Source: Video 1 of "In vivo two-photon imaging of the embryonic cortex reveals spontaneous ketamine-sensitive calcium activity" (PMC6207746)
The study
The authors use two-photon microscopy to image calcium and cell movement in the cortex of living E14-15 mouse embryos still connected to the anaesthetised mother through the umbilical cord, and test how maternal anaesthetics affect them.

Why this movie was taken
It is the basic recording under maternal isoflurane, at E14, with no stimulation described. Cells were loaded with Fluo-4AM, a calcium dye (brighter when calcium rises), injected into the brain ventricle. Single panel, one focal plane, shown in false colour (apparently dark blue low, red to white high; no colour key given). It is not stated whether colour shows raw fluorescence or ΔF/F, or which mouse cross was used. Field of view 314 × 314 µm. The printed clock runs from 0 to 504 s; imaging was at about 1.2 frames per second, played at 50. The methods describe removing frames with strong motion, Kalman filtering and registration, so image noise may change over the movie, and embryo heartbeat can leave motion artefacts.

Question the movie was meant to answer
Does calcium in the loaded cells change over time without stimulation, and if so in which cells and with what timing?

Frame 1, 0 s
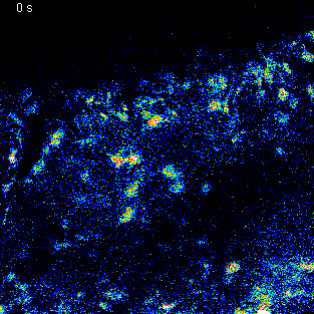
The embryonic cortex at E14 is still being built: radial glia divide at the ventricle and span the wall with long fibres, while intermediate progenitors and newborn neurons migrate outward toward early surface neurons such as Cajal-Retzius cells. In other work, such cells show spontaneous calcium rises before mature synapses exist, and in the living embryo this activity is already present but sparse at E14 [PMC12364939]. Progenitors release calcium from stores, often through ATP and IP3 signalling, and young neurons admit it through voltage-gated channels and receptors, including those for GABA, which depolarises at this age. These rises influence division and migration. Here the placenta keeps the embryo supplied and also delivers the mother's isoflurane, so the recording asks what activity persists under that anaesthetic.

At the start, cells have trapped Fluo-4 unevenly: scattered bodies roughly 10–15 µm across, the size of single somata or tight pairs, stand out from dim tissue, including two bright neighbours side by side. Other bright cells lie along a dark, elongated gap that is possibly a blood vessel. The signal-free region beyond the loaded tissue is probably outside the brain or unloaded. In earlier work, Fluo-4AM put into the embryonic ventricle loaded mainly Tuj1-positive young neurons of the cortical plate [PMC4701926], so most of these cells are probably young neurons, although the dye cannot identify any one of them. One frame cannot separate high calcium from heavy loading; only changes over time in individual cells can.

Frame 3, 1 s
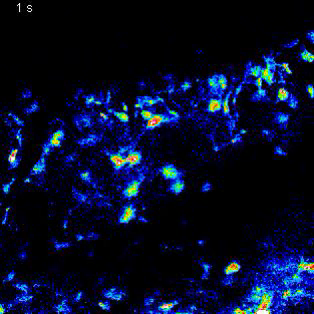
No cell shows a convincing calcium rise or fall over this first second. The same somata stay bright in the same places, and the bright neighbouring pair keeps its relative brightness. The haze between cells drops everywhere at once, which fits the Kalman filter settling rather than calcium leaving the tissue.

With less noise, the loaded cells show more of their shape. Several somata taper into short processes, including the bright cell nearer the tissue edge and one below the pair, and thin dye-filled strands run between cell bodies near that edge. Esterases inside living cells trap Fluo-4, so the dye can outline processes as well as somata. Tapered shapes would suit migrating neurons with leading processes, and the strands could be neurites or radial glial fibres, but shape in one plane cannot decide. Steady brightness for one second still cannot separate resting calcium from dye load, since spontaneous transients in embryonic cortex usually last seconds to tens of seconds.

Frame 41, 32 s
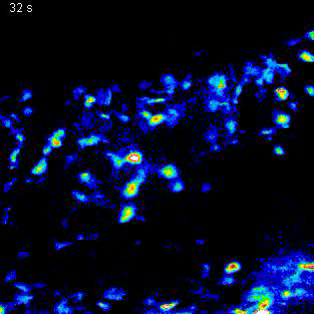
Many cells change brightness over these 32 s, some rising and others falling, so the plane is probably settling to a slightly different depth rather than each cell changing calcium on its own. In the bright pair, one cell drops to a middling level over about 10 s while its touching neighbour climbs to the top of the scale by about 12 s and stays there. Near the tissue edge, two somata fade to well below their starting level; the elongated cell, the soma that later shows a bent process and several somata beyond the strands all brighten. The tapered cell below the pair rises early, then holds.

Opposite changes in cells with their outlines largely in place argue against bleaching or dye leak. Calcium could contribute, through store release or channel entry in the risers and pumping back into stores or out of the cell in the fallers. But movement that brings some cells into the plane and takes others out would produce the same mixture across the field. No wave passes between neighbours. Kalman averaging may blur the true onsets.

At 32 s the strands near the edge vanish abruptly as fine structure softens across the field, a sudden tissue movement rather than a calcium change.

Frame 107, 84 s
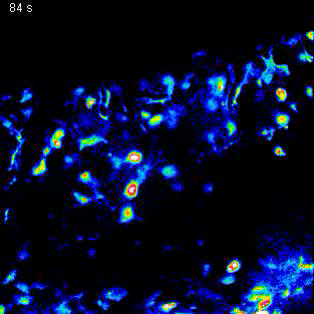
Over these 52 s no cell shows a calcium transient that stands clear of tissue movement. The brighter cell of the pair stays at the top of the scale throughout, so it holds high calcium or a heavy dye load, and saturation could hide smaller changes. The tapered cell below it climbs until about 57 s, dips near 67 s and recovers by 84 s. The soma to its side does the reverse, fading, brightening at 67 s and fading again, and the pair's dimmer partner broadly follows that soma.

This shared timing suggests cells at different depths passing through the focal plane, probably with embryo movement, although calcium changes could be mixed in.

The strands near the edge return from about 35 s, supporting a brief movement at 32 s, and a branched cell there shows its processes more clearly. Somata keep their places, as expected when neuronal migration takes minutes to hours.

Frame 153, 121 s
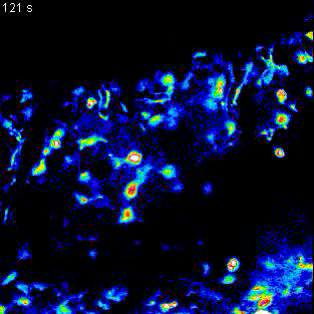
A soma in the row of cells along the dark, elongated gap now shows a good candidate for a spontaneous calcium transient. It is already brightening at 84 s, peaks near 109 s at nearly twice its level of 50 s, and is fading by 121 s. Its outline holds, and the bright cell touching it and the next cells in the row stay nearly steady. A local rise and fall of this kind fits release from stores or channel entry, followed by pumping of calcium back into stores or out of the cell. Small wobbles in it coincide with tissue movement, so depth may contribute a little.

Most other loaded cells hold a steady level, and no wave passes between them. The tapered cell below the pair slips slightly, while the soma to its side and the pair's dimmer partner gain modestly, the same opposed pattern that suggests small focal shifts. The soma with a bent process brightens by about 91–96 s and stays brighter, which could be a slow calcium rise or a change of depth. Another, beyond the branched cell, brightens clearly near the end, but its outline also becomes rounder, so a different slice through the cell may explain it.

Dim signal between somata rises broadly from about 102 s, more likely changed noise or background than coordinated signalling.

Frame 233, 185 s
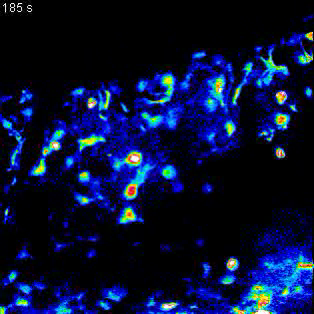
The soma along the dark gap completes its rise and fall: it drops from its peak to about its earlier resting level by 130–135 s, while the cell touching it stays bright. That return strengthens the reading of one calcium transient, lasting close to 40 s at half height, with calcium then pumped back into stores or out of the cell. A smaller brightening near 150 s leaves it partly raised.

The other loaded cells largely hold their level, with no wave between neighbours. A dim soma across a small dark hollow from the bent-process cell brightens for about 20 s, peaking near 176 s. The fading soma just deeper recovers at the same time and the elongated cell dips, so a small depth shift may explain it. The tapered cell below the pair rises slightly until about 153 s and falls back, while the soma to its side and the pair's dimmer partner dim and partly recover, again the opposed pattern of movement.

The soma beyond the branched cell loses part of its high signal by 185 s and now shows thin processes, so its late brightening was probably a different slice through the cell. The bent-process cell stays elevated about 90 s after its rise, which could be sustained calcium entry or a lasting change of depth.

Under isoflurane, activity in this plane is so far sparse; this movie alone cannot say whether the anaesthetic suppresses it.

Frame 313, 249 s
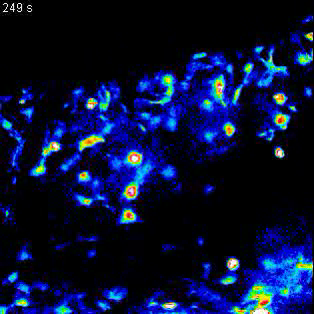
Several cells shift brightness over this minute, but most changes look more like a slow drift in depth than calcium transients. The tapered cell below the pair climbs to near the top of the scale by about 208 s, eases at 217 s, then recovers and holds, while the soma to its side fades by about 208–217 s and stays dim. An elongated cell nearer the tissue edge brightens on almost the same schedule, including the dip at 217 s, as dim strands appear at both its ends, probably its own processes or neighbouring fibres entering the plane. A rounder soma farther along the tissue keeps its shape as it brightens, but it has risen in near step with the elongated cell throughout, so a shared drift explains it better than calcium entry in that one cell.

The soma below the tapered cell is a weak candidate for a calcium change: it brightens until about 225–230 s, reaches the top of the scale at its centre, and eases back by about 245 s with its outline kept.

The soma just deeper than the bent-process cell fades further by 208 s as its outline breaks up and a thin streak appears beside it, which fits tissue moving through the plane. The bent-process cell stays bright, and no wave spreads.

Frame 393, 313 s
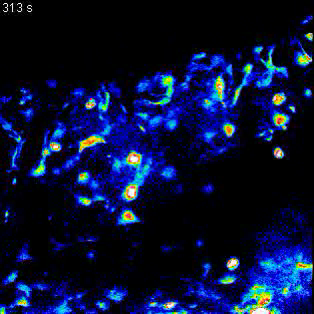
The loaded cells mostly keep a stable calcium level or dye load over this minute, with no isolated transient and no wave between neighbours. The brighter cell of the pair stays at the top of the scale, and the tapered cell below reaches it by about 259 s and remains there. Healthy cells normally pump calcium back into stores or out across the membrane, so minutes at the ceiling probably reflect heavy loading. Sustained calcium in a stressed cell is also possible, and saturation would hide small transients.

The elongated cell nearer the tissue edge dims modestly around 272–281 s and partly recovers, which small depth shifts could explain. The soma beyond the branched cell brightens by about 291 s, but a thin process beside it becomes clearer, again suggesting a new slice. The rounder soma farther along the tissue holds its brightness without returning to baseline, as a lasting change of depth would leave it.

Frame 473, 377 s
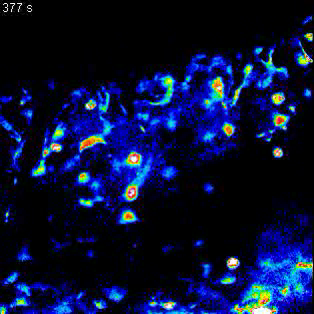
Calcium or dye level stays broadly stable in most loaded cells, with no wave between neighbours, and the clearest change is a movement of the tissue. At about 331 s fine structure softens across the field within a frame or two. The tapered cell below the pair loses most of its saturated core and the elongated cell nearer the edge dips at the same moment. Pumping of calcium back into stores or out across the membrane would not strike separate cells so abruptly together, so a shift in depth is the better explanation. The elongated cell recovers from about 345 s and holds, and the tapered cell regains only part of its core by 377 s; cells at different depths could diverge this way.

The soma along the dark gap that rose and fell near 109 s begins a second, smaller brightening from about 370 s and is still bright at 377 s. It keeps its place and outline while its touching neighbour stays steady, so a brief calcium rise is possible.

The pair's brighter cell remains saturated at its core, and the bent-process cell stays bright. Somata still keep their places, so no migration is evident.

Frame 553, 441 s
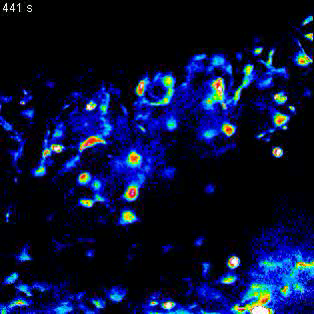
Two somata in different parts of the tissue now show candidate spontaneous calcium rises, one after the other. The soma beyond the branched cell brightens from about 384 s, reaches the top of the scale by about 400 s and holds for some 20 s, then returns to near its earlier level by 441 s. Its shape holds, and neither the thin process beside it nor the branched cell brightens with it. A rise and fall in one cell, over roughly 30 s at half height, fits release from stores or channel entry followed by pumping back into stores or out of the cell.

The soma across the small dark hollow from the bent-process cell then makes the largest rise so far. After a slight brightening near 402 s it climbs steeply from about 419 s and is near the top of the scale at 441 s, while the bent-process cell beside it barely changes. It also becomes more compact and sharply outlined, so a small depth shift could contribute; a return to baseline with its shape kept would strengthen the calcium reading. The second rise starts as the first fades, but the cells are far apart and no wave links them.

The bright central somata lose their saturated cores by 441 s. Part of the tapered cell's loss comes in a single step at about 430 s, as the whole field jumps, so it is probably a change in depth, which leaves heavy loading possible. The second, smaller rise in the soma along the dark gap is largely over by about 390 s.

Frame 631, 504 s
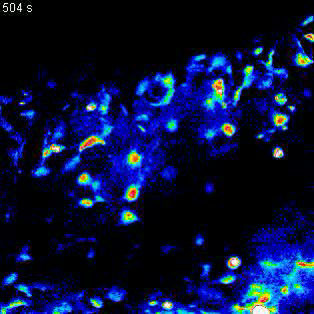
The soma across the hollow from the bent-process cell completes what now looks like a single spontaneous calcium transient. It peaks near 446 s, stays high until about 451 s, falls through 462 s to a low level by about 473 s, and remains there to the end. With the rise after 419 s, the event lasts roughly 50 s, which fits calcium released from stores or admitted through channels, then pumped back into stores or out of the cell. The dye outlasts the event, since a dim soma remains.

Most nearby somata change little, which argues against a general shift in depth. However, the active soma loses its sharp outline as it dims, and the lower process of the bent-process cell fades slightly by 473 s, so local movement may contribute. The soma beyond the branched cell stays near its resting level, so its earlier rise was also a passing event.

No wave spreads to neighbours. Over the whole recording, this plane shows mostly stable or slowly drifting cells and three good candidate transients in separate cells: near 109 s along the dark gap, near 403 s beyond the branched cell, and near 446 s beside the hollow. The identity of these cells and the dependence of their activity on isoflurane remain unknown.

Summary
The embryonic cortex contains dividing progenitors and migrating young neurons, which in other work show spontaneous calcium rises from store release or channel entry before mature synapses form. Here the placenta supports the embryo and delivers maternal isoflurane. Fluo-4 is trapped in scattered living cells, probably mostly young cortical-plate neurons as in earlier work with this loading method [PMC4701926], and reports their calcium, together with dye load and depth in the plane.

Many cells changed together in opposed directions over the first 32 s, at 67 s and later, and some steps came with abrupt movements at 32, 331 and 430 s, so embryo movement and slow depth drift explain most brightness changes. Three somata stood apart from that pattern. One along the dark gap rose and fell around 109 s, with a smaller rise near 379 s. One beyond the branched cell rose and fell between about 384 and 441 s. One across the hollow from the bent-process cell rose after 419 s and was low again by 473 s. No wave crossed the tissue, and most somata kept their places throughout.

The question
Calcium probably does change without stimulation, but in few cells and at separate times. The three candidate transients peak near 109, 403 and 446 s and last about 30–40 s at half height. The last is the largest: the soma is dim at 377 s, near the top of the scale at 441 s, and low from 473 to 504 s. Their neighbours mostly do not follow, so the events look local and unsynchronised. Sparse activity at E14 agrees with other work in living embryos [PMC12364939]. Slower shifts in the elongated, rounder and central cells (compare 84, 185, 377 and 504 s) are better explained by depth. Individual cell types cannot be identified, and without a no-anaesthetic comparison the movie cannot show whether isoflurane reduces activity.

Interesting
1. Cells and curved processes border a dark, round hollow near the tissue edge, almost enclosing it from about 441 s. They could be endothelial cells or pericytes around a small vessel, which would make the active soma vascular rather than neuronal, although a hollow nearly 20 µm wide is broad for a capillary. The soma with the 109 s transient also borders a dark gap that may be a vessel. I have low confidence in this. Injecting a fluorescent dextran into the embryo's circulation and staining for endothelial and pericyte markers would test it.

2. The elongated cell brightens over minutes, clearly higher at 377 and 504 s than at 84 s, while the central somata lose saturation. Slow calcium loading in one cell is possible, but the rounder soma farther along the tissue rises in near step with it, so depth drift is more likely. Volume imaging with a calcium-insensitive second dye would separate them.

3. A branched cell near the edge keeps the arrangement of its arms between 84 and 504 s while its broad lower part fades. It could be a microglial cell or a Cajal-Retzius neuron. I am moderately sure of the branching, but this plane gives little evidence that the arms move. Z-stacks in a Cx3cr1 reporter embryo, with reelin staining afterwards, would help decide.

